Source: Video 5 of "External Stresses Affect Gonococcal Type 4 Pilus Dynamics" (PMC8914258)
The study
The authors label the type 4 pili (T4P, thin extracellular filaments that can elongate and retract) of living gonococci with a fluorescent dye, film them, and measure pilus production, length and speed with and without external stresses such as antibiotics, hydrogen peroxide and acid.

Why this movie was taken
It is part of the test of lactic acid and external pH. Strain Ng226 carries a cysteine in the major pilin PilE (T126C), which binds Alexa Fluor 488 maleimide (shown in white). Pili are labelled, and so is pilin in the cell envelope, so cell bodies look very bright. Medium contained 100 mM lactic acid, adjusted with NaOH; cells spent about 10 min in it before imaging under an agar pad by spinning disc confocal. Panels: left pH 5.5, centre pH 6.3, right pH 7.0 (the pH of the other experiments). Frames 0.05 s apart, 150 frames, about 7.5 s; playback 3x. Scale bars 2 µm.

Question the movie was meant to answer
How do the pili look and behave over time at each external pH?

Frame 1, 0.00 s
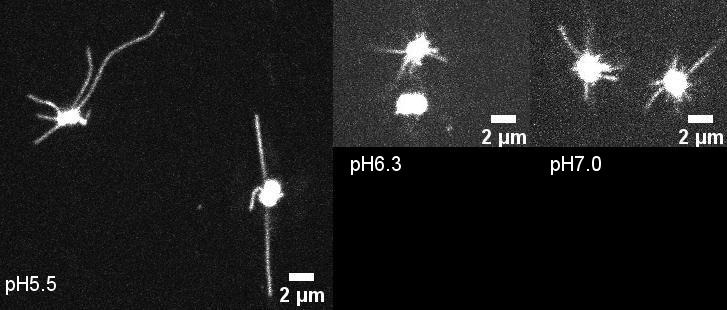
Each gonococcus carries type 4 pili, thin polymers of PilE assembled from a pilin pool in the inner membrane. In earlier work, the ATPase PilF powers elongation, PilT powers depolymerization back into the membrane (PMC4449605), and the filament passes through the outer-membrane PilQ pore. The balance of the two motors sets pilus number and length, and retraction, at roughly 1–2 µm/s (PMC3691265), drives twitching, attachment and microcolony formation. The dye on PilE outlines the filaments, while labelled envelope pilin saturates the cell bodies and hides pilus bases.

The experiment asks whether acid shifts this balance. More lactic acid is protonated at lower pH and can enter and acidify the cytoplasm, which might affect motors or energy supply; acid could also alter the filaments directly or injure the cell.

After about 10 min of exposure, the pH 7.0 cells bear several short pili, mostly 1–4 µm, radiating in different directions. At pH 6.3 one cell has a similar short array and its neighbour shows little more than a stub. At pH 5.5 the filaments are not clearly fewer, about six on one cell and three on the other, but the longest are much longer, one curving for about 10 µm and others straight for 5–7 µm. They stand out from their background more strongly than pili in the other panels, which may mean bundling, although contrast is scaled separately for each panel. One frame cannot show whether these pili are moving or stalled.

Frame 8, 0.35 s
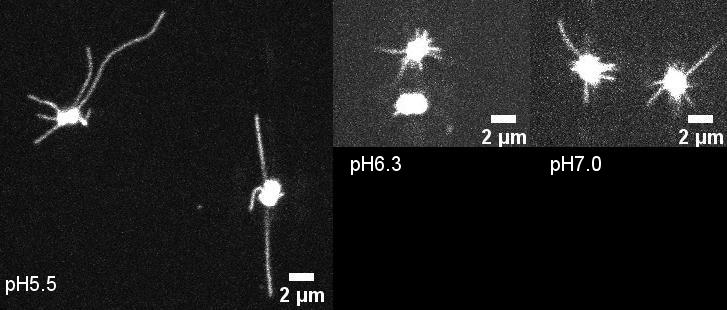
At pH 7.0 and 6.3 short pili are already changing length, while the long pH 5.5 filaments hold their positions. On the right-hand pH 7.0 cell the upward pilus draws in by about 0.5 µm and a faint process becomes clearer on its lower flank. On the left-hand cell the long, curved pilus and the downward one each extend by roughly 0.3 µm as the lower of two side pili begins to shorten, so elongation and retraction probably run together on one cell. On the pH 6.3 piliated cell, a pilus on the far side from the sideways one draws in by 0.4–0.5 µm, while the oblique pilus pointing toward the neighbour and the sideways pilus keep their directions. These changes match typical motor speeds, although movement through the focal plane could mimic part of them.

At pH 5.5 the tips show no clear displacement and even the 10 µm filament keeps its bends. Fixed bends alone are weak evidence for bundling or surface attachment: the curved pH 7.0 pilus also holds its shape, and in the study's standard film of untreated dynamics a curved pilus 5–6 µm long keeps its path while retracting. Motor arrest is possible, but a pause would look the same over so short a time.

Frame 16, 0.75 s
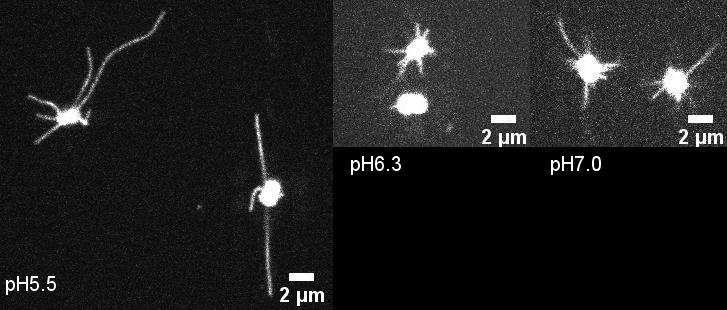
At pH 7.0 and 6.3 individual pili now shorten progressively along their own axes, which fits PilT-driven retraction better than swinging. On the right-hand pH 7.0 cell, the lower-left pilus loses about 0.5 µm over 0.4 s without changing direction, while the process on the other lower flank becomes fainter but keeps its reach. On its neighbour, the lower of two side pili shortens by about 0.6 µm while the upper one ends slightly longer, and the downward and long, curved pili keep extending. At pH 6.3 the sideways pilus draws in by 0.3–0.5 µm and one on the opposite flank by about as much, while the top pilus grows by roughly 0.4 µm, a clear case of elongation beside retraction. The neighbour begins to show a stub on its flank. These rates, roughly 1–1.5 µm/s, match gonococcal motor speeds known from other work (PMC3691265), although tilting out of focus could mimic part of the change. Pili on one cell behave differently, so each machine is probably switching independently.

At pH 5.5 the long filaments keep both their tips and bends. A working motor could have moved a tip measurably by now, so motor stalling or immobilization by attachment or bundling becomes more likely, but a shared pause remains possible.

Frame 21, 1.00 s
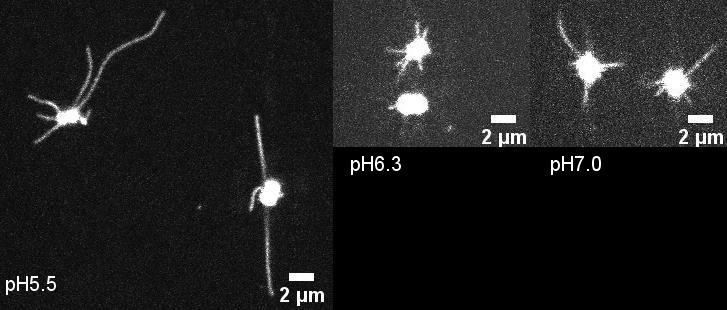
At pH 7.0, pili on the same cell keep moving in different directions, supporting independent switching between elongation and retraction. On the right-hand cell, the lower-left pilus draws in by about 0.4 µm along the same axis, somewhat faster than before, so PilT has probably continued depolymerizing it. The faint process just above it reaches farther out, consistent with elongation, although it could be settling into focus. The weak process on the other lower flank persists. On the left-hand cell, the lower side pilus shortens nearly into the envelope glow while the upper one lengthens by about 0.25 µm, and the long, curved pilus stops extending.

At pH 6.3, the sideways pilus keeps shortening, only more slowly, while the top pilus gains a further 0.2 µm and the one on the far flank is almost gone. PilF and PilT are therefore probably active side by side at this pH too. The neighbour's flank stub becomes more distinct, so that cell is not bare.

At pH 5.5, the long filaments keep their tips and bends, still compatible with stalled motors, anchoring or bundling.

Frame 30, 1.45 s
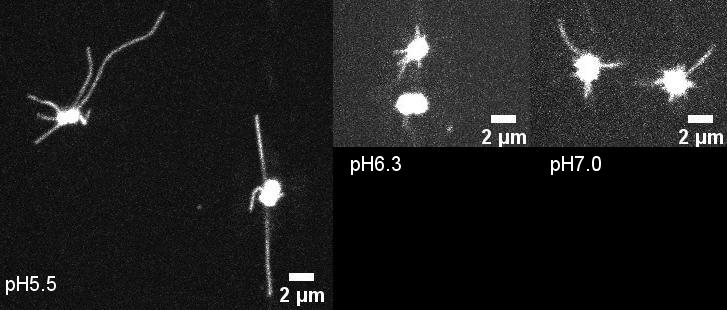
At pH 7.0 a retraction runs to completion: the right-hand cell's lower-left pilus, which has been shortening since the earlier frames, disappears into the envelope glow by about 1.4 s, as expected if PilT depolymerizes it back to its base. The same cell's long pilus also starts to retract, losing about 0.4 µm. The faint process on its left side stays extended, while new short spikes appear on its lower and right flanks, probably pili beginning to elongate or swinging into focus. On the left-hand cell the downward pilus, which had been extending, turns and draws in by roughly 0.6 µm along its axis, again at motor-like speed, while the sideways one holds still.

At pH 6.3 the sideways pilus keeps retracting, by about 0.5 µm. The top pilus finishes growing near 1.2 s and draws back almost at once, so its machine switches direction with little rest. The neighbour's flank stub disappears by 1.4 s as a downward process emerges from it.

At pH 5.5 every long filament keeps its tip and bends. With pilus turnover visible over the same period in the other panels, a brief shared pause becomes less likely, but stalling and anchoring remain inseparable.

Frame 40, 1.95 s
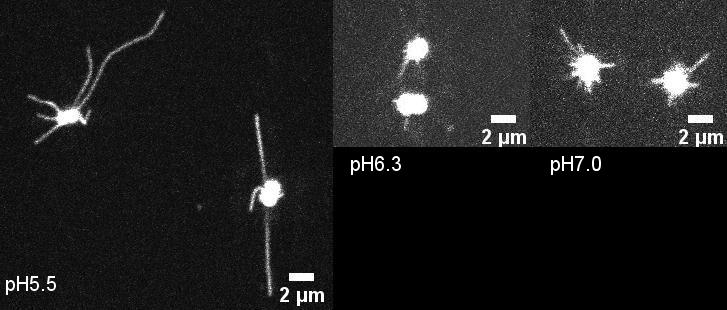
At pH 7.0, several pili on both cells retract over the same half second, including the two longest. The left-hand cell's long pilus, which had extended earlier, and the right-hand cell's upper one, already in retraction, each draw in by about 0.7–0.8 µm along their own axes, while the left-hand cell's sideways and downward pili shorten by roughly 0.5 µm. That is about 1–1.6 µm/s and fairly steady, as expected for PilT. The right-hand cell's faint left process also loses its outer part, yet its lower and right-flank spikes lengthen and a new spike emerges beside its neighbour's long pilus, so these machines are still not switching together.

At pH 6.3 the piliated cell's sideways and top pili both draw in to stubs by the end of the interval, while its oblique one keeps its length. The neighbour's downward process, on the side facing away, is clearer, through elongation or settling into focus.

At pH 5.5 the long filaments are unchanged, so nearly 2 s passes without measurable extension or retraction.

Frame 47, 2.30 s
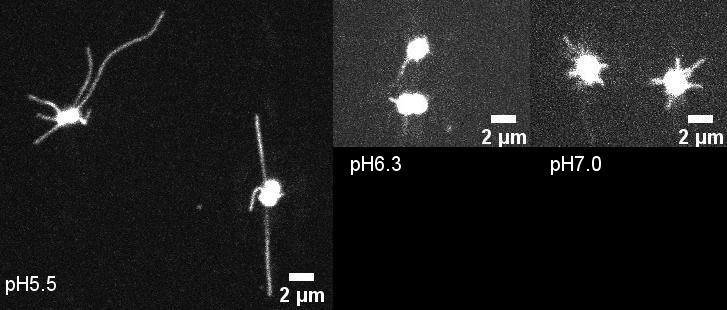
At pH 7.0 elongation and retraction run side by side on the same cells, so PilF and PilT activity remains local to each machine. On the right-hand cell the pilus on top grows outward by about 0.2–0.3 µm into a distinct filament, and its right and lower pili each gain about as much. The cell's long pilus beside it meanwhile keeps retracting at a steady rate, losing about 0.5 µm. On the left-hand cell the sideways and long pili each draw in by roughly 0.6 µm, continuing their retraction, and the downward one shrinks nearly into the envelope glow. A lower-right spike on this cell protrudes about 0.3 µm farther along one axis, as expected for elongation.

At pH 6.3 the oblique pilus holds its length, while the neighbour sends out a short process on its flank by 2.3 s, either newly extended or swung into focus.

At pH 5.5 tips and bends are unchanged, which adds time but does not separate stalling from anchoring.

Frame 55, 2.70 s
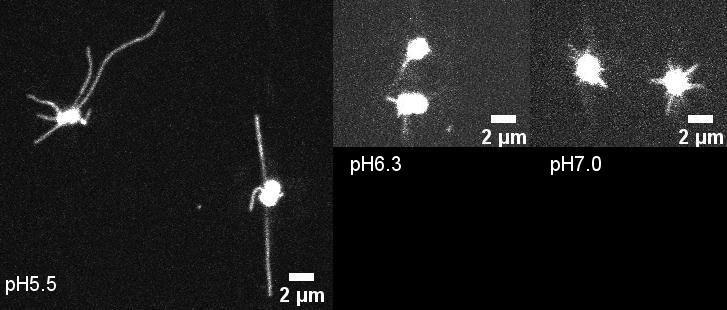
At pH 7.0 at least one machine probably reverses: the right-hand cell's top pilus, which had just elongated, draws back by about 0.4–0.5 µm by 2.6 s, as if PilT has taken over from PilF, although a new spike beside it leaves room for tilting. The long pilus on this cell shortens by roughly 0.6 µm, near 1.5 µm/s, and the left one begins to draw in, while the lower-flank pilus extends by about 0.4 µm and the right one by 0.2 µm. On the left-hand cell the sideways pilus shrinks into the envelope glow by about 2.5 s. Its long pilus retracts without a break, losing some 0.7 µm at about 1.7 µm/s, while the lower-right spike grows by about 0.3 µm. Motor switching therefore remains local.

At pH 6.3 the neighbour's flank process becomes slightly longer and its downward one gains roughly 0.4 µm, consistent with elongation or settling into focus. The oblique pilus persists.

At pH 5.5 no long filament changes tip or bend, so the immobility now spans 2.7 s.

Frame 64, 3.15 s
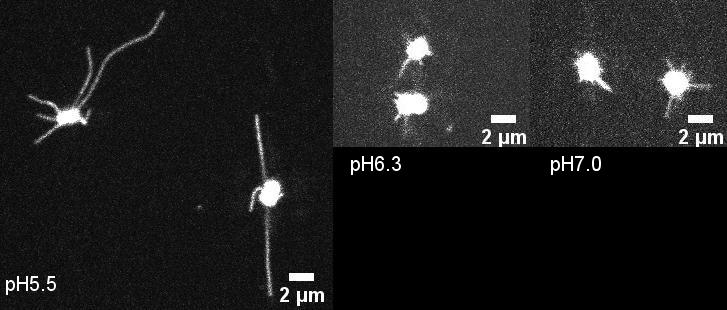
At pH 7.0 the machines finish several retractions while others on the same cells elongate, so energy supply supports both directions at once. The right-hand cell's long pilus, drawing in since about 1.0 s, disappears into the envelope glow by about 3.1 s, and its left pilus retracts steadily by some 0.6 µm. Its right pilus meanwhile lengthens by about 0.4 µm, near 1 µm/s, and its lower one by about 0.3 µm. The left-hand cell's long pilus retracts to a short stub, while its lower-right pilus grows steadily by about 0.5 µm along one axis, as expected for PilF-driven assembly, possibly reusing pilin returned by retraction.

At pH 6.3 the oblique pilus holds while a short downward pilus emerges beside it. The neighbour's flank process draws in by roughly 0.5 µm as short spikes appear below and above it, probably separate pili.

At pH 5.5 the long filaments keep tips and bends. Most pH 7.0 pili have now been replaced or substantially changed in length, which makes a chance pause at pH 5.5 unlikely.

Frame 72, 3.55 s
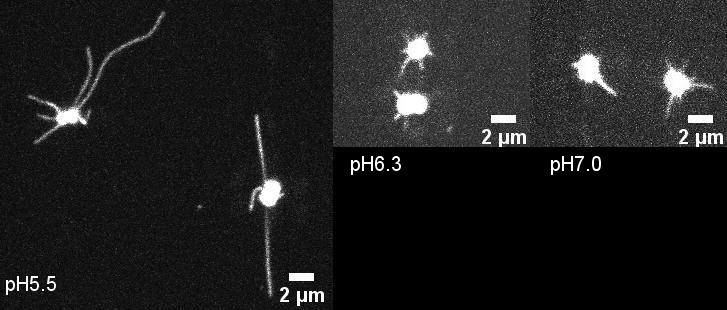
At pH 7.0 elongation is now the clearest activity, so the retractions that just finished have not left the cells unable to assemble pili. The left-hand cell's lower-right pilus keeps growing along one axis, adding about 0.4–0.5 µm in 0.4 s (roughly 1.1 µm/s), as expected for sustained PilF-driven assembly. A short spike appears on this cell's left flank by about 3.4 s, probably a new pilus. On the right-hand cell the lower pilus reaches its longest near 3.4 s, while the right one tilts slightly downward near the end with little net growth. That swing suggests a flexible filament free of the surface, unlike those at pH 5.5.

At pH 6.3 the upper cell's oblique pilus keeps its length, and the short downward pilus beside it grows by about 0.3 µm as new spikes rise on the upper and sideways flanks. On its neighbour the earlier flank process is gone and the downward one shortens, while the spike above lengthens, so both directions probably run there as well.

At pH 5.5 even the shorter filaments keep their tips and shapes, so length alone does not explain the immobility.

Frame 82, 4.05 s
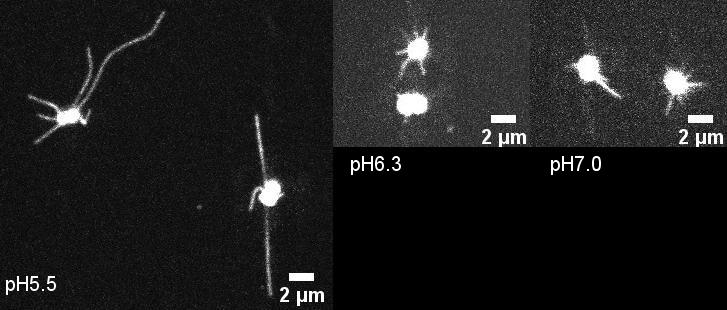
At pH 7.0 the left-hand cell's lower-right pilus continues its long growth run. It adds about 0.5 µm along the same axis at close to 1 µm/s, so PilF-driven assembly has now been sustained on one filament for some 2 s. The right-hand cell's right pilus, which had stopped growing, begins to draw in at about 3.65 s and loses roughly 0.5 µm, near 1.3 µm/s, as PilT would do, although its faint tip may also be leaving focus. The lower pilus shortens by only about 0.25 µm and then settles, so each machine again behaves on its own.

At pH 6.3 the neighbour loses its visible processes one by one: the lower-flank spike is gone by about 3.9 s, and the upper spike and the downward process are much shorter by the end, probably by retraction. On the upper cell the oblique pilus holds while the shorter downward pilus, a sideways spike and an upper-right spike each lengthen by 0.3–0.4 µm, so assembly continues at this pH.

At pH 5.5 all long filaments keep their tips and bends, now for 4 s.

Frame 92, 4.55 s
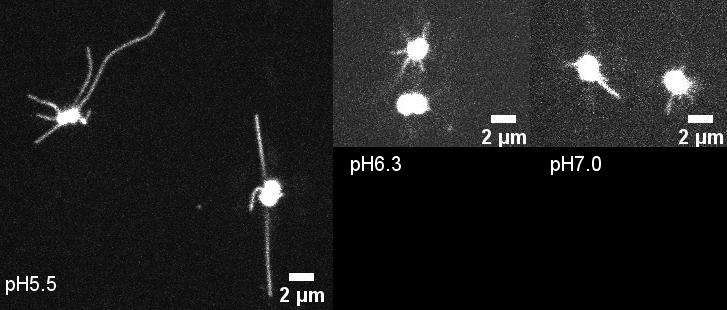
At pH 7.0 a long elongation turns into retraction on the same filament. The left-hand cell's lower-right pilus extends until about 4.2 s, reaching nearly 3 µm beyond the envelope, rests for no more than about 0.2 s, and starts to shorten from about 4.4 s, so PilT has probably replaced PilF with little delay. The spike on this cell's far flank still lengthens by about 0.2 µm. On the right-hand cell the lower pilus holds its length, while the right one first swings slightly upward, as a flexible, unanchored filament would, and then is lost from about 4.3 s. That loss is too fast to be retraction alone, and the pilus turns diffuse as it goes, so it has probably tilted out of focus, perhaps while retracting.

At pH 6.3 the upper cell's upper-right and sideways spikes each lengthen by roughly 0.4 µm, consistent with elongation, as the shorter downward pilus shortens. Both directions therefore also operate side by side on this cell. Its neighbour loses its last clear processes.

At pH 5.5 the long filaments remain unchanged.

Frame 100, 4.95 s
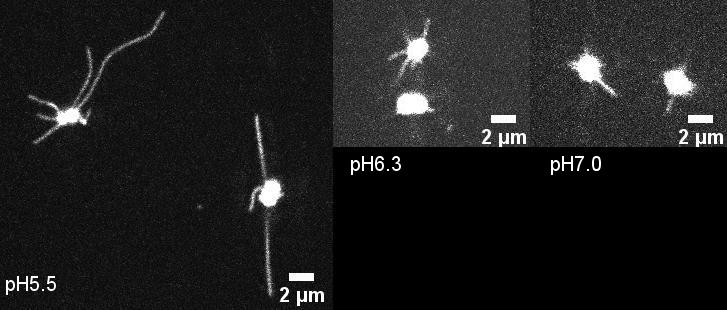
At pH 7.0 the left-hand cell's lower-right pilus retracts steadily after its long growth run, as expected if PilT now dominates. It loses about 0.4 µm along the same axis at about 1 µm/s, so extension, a brief turnaround and retraction of one pilus are visible in sequence. The spike on this cell's far flank also draws in slightly, while the right-hand cell's lower pilus still holds, a real rest on one machine while others work.

At pH 6.3 the upper cell's sideways pilus lengthens by about 0.4 µm and swings slightly downward, and the upper-right one grows by about 0.3 µm; the oblique lower-left one keeps its length. The shorter downward pilus and the upper-left spike shrink or fade over the same time, so gain and loss continue together. The neighbour, which had lost its clear processes, sends out a new spike on its lower right flank.

At pH 5.5 the long filaments keep their tips and bends. A short process beside the left-hand cell may shift slightly; if so, immobility is not absolute there, but this could be mere bending.

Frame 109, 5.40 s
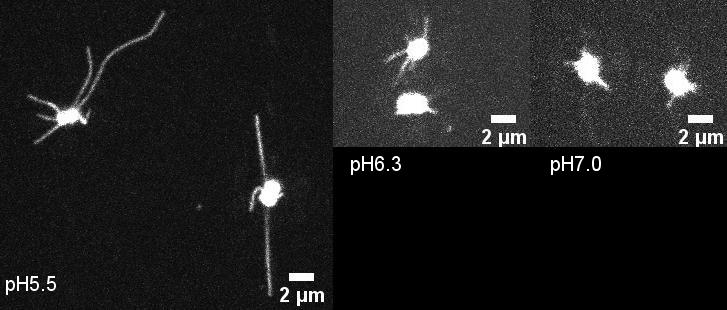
At pH 7.0 retraction now leads on both cells. The left-hand cell's lower-right pilus keeps shortening along the same axis, losing about 0.6 µm. The average, roughly 1.3 µm/s, fits PilT-driven depolymerization, and more than half of what PilF built during the long growth run has now gone back. On the right-hand cell the lower pilus, which had nearly held its length for about 1 s, draws in by some 0.3–0.4 µm. A working machine can therefore rest that long and still restart, whereas the left-hand pilus turned round almost at once.

At pH 6.3 the upper cell's sideways pilus reaches about 0.3 µm farther, still swinging downward, and the upper-right one reaches its longest, while the oblique one holds. The neighbour's new flank spike keeps growing by about 0.25 µm, so elongation leads on these cells.

At pH 5.5 every long filament keeps its tip and bends, now for 5.4 s, well beyond the pauses seen at pH 7.0.

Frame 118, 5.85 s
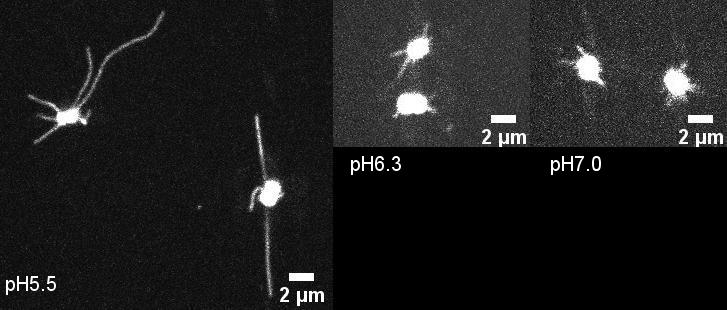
At pH 7.0 assembly and retraction again run on opposite sides of one cell. The left-hand cell sends out a pilus on its upper-left flank, which rises by about 0.5 µm along one axis from about 5.5 s, consistent with PilF-driven elongation. Meanwhile its lower-right pilus loses another 0.5 µm at about 1 µm/s, so PilT is probably still running on that filament. On the right-hand cell the upper spike becomes more distinct, while the lower and right ones blur late, through retraction or tilting out of focus.

At pH 6.3 retraction takes over on the upper cell: its sideways pilus draws in by roughly 0.6 µm and swings back upward, and its upper-right pilus shortens by about 0.5 µm, both without a visible rest after their growth. The neighbour gains a stub on its lower-left flank.

At pH 5.5 the long filaments stay put, yet the left-hand cell's short process again shifts slightly, by less than 0.1 µm. Probably it flexes freely, whereas the long filaments are stiffened or held along their length.

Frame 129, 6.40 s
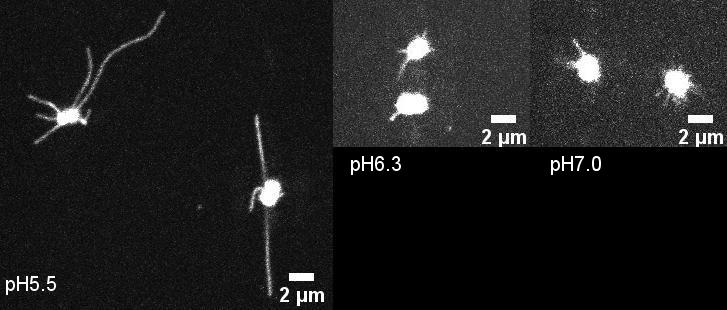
At pH 7.0 the left-hand cell nearly finishes one pilus cycle while assembling another. Its lower-right pilus shortens almost into the envelope glow, leaving at most a stub, so PilT has returned the filament built during the long growth run and completed the sequence of extension, brief turnaround and retraction. The upper-left pilus keeps growing, adding roughly 0.5 µm along one axis at about 1 µm/s, as expected for continued PilF-driven assembly. On the right-hand cell the upper and right spikes fade while a faint lower-left one extends by about 0.5 µm, through motor activity or changes of focus.

At pH 6.3 the upper cell's sideways pilus draws in by about 0.6 µm, at motor-like speed, and its upper-right one by about as much, while its lower-left one persists and a new spike starts on the flank opposite the sideways pilus. The neighbour's lower-left stub lengthens by about 0.4 µm as its opposite flank process disappears, so both directions run on that cell too.

At pH 5.5 the long filaments keep their tips and bends, now for 6.4 s, longer than the roughly 5 s cycle just ending at pH 7.0.

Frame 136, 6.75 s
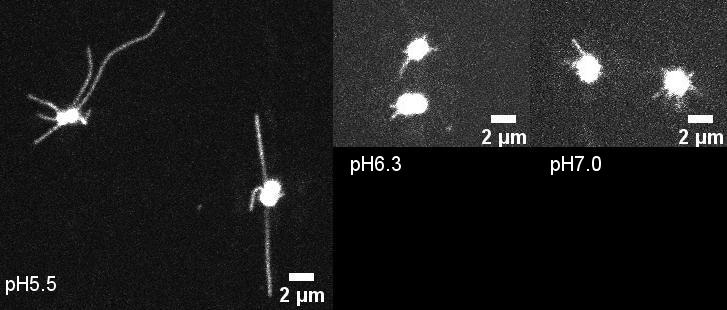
At pH 7.0 the left-hand cell's upper-left pilus stops growing and keeps its length throughout. Its machine has probably paused after PilF-driven assembly, without PilT taking over yet. The right-hand cell stays active: its lower-left pilus reaches about 0.25–0.3 µm farther along roughly the same axis, near 0.7 µm/s, as expected for elongation. Its diffuse lower-right process becomes a shorter, sharper spike, and another spike emerges on the upper-right flank by 6.7 s. Retraction, new assembly or movement through focus could explain these two changes.

At pH 6.3 the upper cell's sideways pilus goes on retracting, nearly to its base, while the spike on the opposite flank lengthens by roughly 0.25 µm, so machines on two sides of the cell run in opposite directions. Its lower-left pilus holds. The neighbour's lower-left stub draws in slightly, and a short spike appears above it, probably a separate pilus.

At pH 5.5 every long filament keeps its tip and bends, which adds time but still cannot separate stalled motors from anchoring or bundling.

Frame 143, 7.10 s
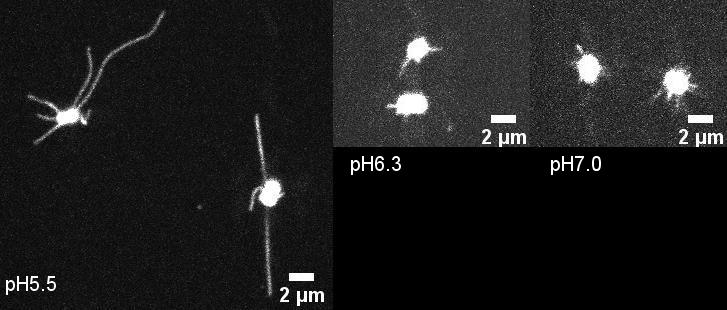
At pH 7.0 the left-hand cell's upper-left pilus ends its pause and begins to retract, so PilT has probably replaced PilF on this filament. It draws in fairly steadily from about 6.8 s, losing about 0.5 µm along its own axis (roughly 1.6 µm/s). That makes it a second pilus seen to pass through growth, rest and retraction, and this rest lasted about 0.4 s. A short spike below it shrinks too. On the right-hand cell the lower-left pilus creeps slightly farther out, while the right-flank one reaches slightly farther, by elongation or settling into focus.

At pH 6.3 the upper cell's new spike, opposite the former sideways pilus, gains another 0.3 µm, while its lower-left pilus shortens slightly after holding its length for most of the movie. The neighbour's lower-left stub is nearly lost as the spike just above it lengthens by about 0.3 µm, so they probably are separate pili in opposite phases.

At pH 5.5 the long filaments keep their tips and bends, now for 7.1 s.

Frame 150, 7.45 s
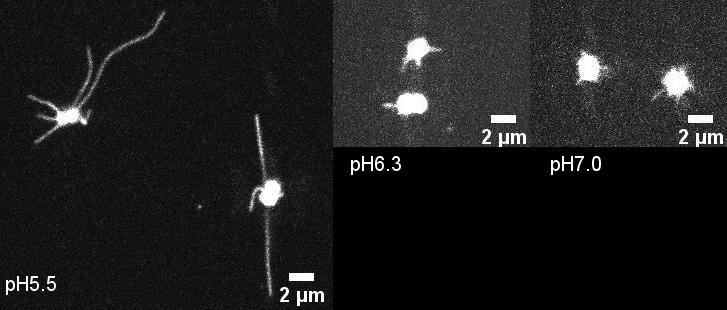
At pH 7.0 the left-hand cell's upper-left pilus continues the retraction that began after its pause. It loses about 0.4–0.5 µm, leaving a stub at the envelope, so PilT has probably removed most of what PilF assembled. On the right-hand cell the lower-left pilus holds, while the right-flank and downward processes fade and an upper-right spike becomes clearer from 7.3 s, through motor activity or changes of focus.

At pH 6.3 the upper cell's lower-left pilus shortens slightly as a stub emerges beside it and its newest spike stops growing. The neighbour's flank pilus lengthens by roughly 0.2 µm, so turnover continues there too.

At pH 5.5 the long filaments end with the tips and bends they started with, after about 7.5 s. Since such filaments must once have been assembled, probably acid later blocked net length change, by stalling motors, injuring the cell, or bundling or anchoring pili; this movie cannot tell which.

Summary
Gonococcal type 4 pili are PilE polymers. In earlier work, PilF assembles them and PilT depolymerizes them into the membrane (PMC4449605); the motors themselves are not visible here. At pH 7.0, cells start with several 1–4 µm pili and change them from the first frames. Pili shorten at roughly 1–1.8 µm/s and grow at about 1 µm/s, and the two longest, one of which first extends, retract from about 1.0–1.4 s to stubs or less by about 3.2 s. One pilus grows from about 1.5 to 4.2 s, turns round within about 0.2 s and retracts almost completely by 6.4 s; another grows from about 5.5 to 6.4 s, rests for 0.4 s and retracts. Neighbouring pili often act oppositely, so control is probably local to each machine. At pH 6.3, short pili do the same at about 0.7–1.5 µm/s, such as the top pilus that grows to 1.2 s and is gone by 2 s, but one blurred oblique pilus keeps its length until about 6.5 s. At pH 5.5, filaments up to about 10 µm keep their tips, within about 0.04 µm, and bends for the whole 7.5 s, while one short process shifts slightly.

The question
At pH 7.0 and 6.3, pili are short, point in several directions and elongate, turn and retract within seconds (compare 0.00, 1.95, 3.55, 5.85 and 7.45 s), with rests that are mostly brief. At pH 5.5, filaments are similar in number, but the longest are much longer, strongly labelled and essentially motionless, with matching outlines in all five frames. The movie shows this contrast clearly, but answers the wider question only partly: each panel has just two cells, and focus changes may mimic some length changes. It cannot say whether acid stalls motors, bundles pili, attaches them to the surface or injures the cells, nor separate external pH from entry of lactic acid, nor show how the long filaments formed. In other work without lactic acid, gonococcal motor speeds were unaffected by external pH from 6.0 to 7.8 (PMC3691265). With 100 mM lactic acid for 40 min, a membrane-impermeant dye entered gonococci from pH 5.5 downward, and killing at pH 6.0 was slight (PMC4726613), so loss of membrane integrity or energy is a serious candidate.

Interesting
First, the pH 5.5 filaments neither bend nor change length, and two lie side by side near one cell. They stand out from background noise about three to four times more strongly than pH 7.0 pili, which could mean bundling, but label and illumination may differ between panels. Fixed bends are weak evidence, because in the study's standard film of untreated dynamics a curved 5–6 µm pilus keeps its path while retracting at about 2 µm/s. I am sure of the immobility, unsure of the cause. Electron microscopy, calibrated filament brightness and gentle flow could separate bundling from anchoring, a viability dye would test injury, and restoring pH 7.0 would test reversibility.

Second, one pH 5.5 cell holds two straight filaments on nearly opposite sides. They may be under tension from stalled retraction, or simply stiff bundles. This is speculative; cutting one with a laser and watching for cell recoil, with a *pilT* mutant for comparison, would test it.

Third, the pH 7.0 cells show fewer long pili at the end than at the start. Illumination damage, bleaching, focus drift or chance could explain this, so confidence is low. Dimmer or intermittent illumination, z-stacks and more cells would help. New pili are still labelled, probably from recycled pilin, as suggested before for *Neisseria* (PMC4449605); bleaching extended filaments and then following regrowth could test that reuse.

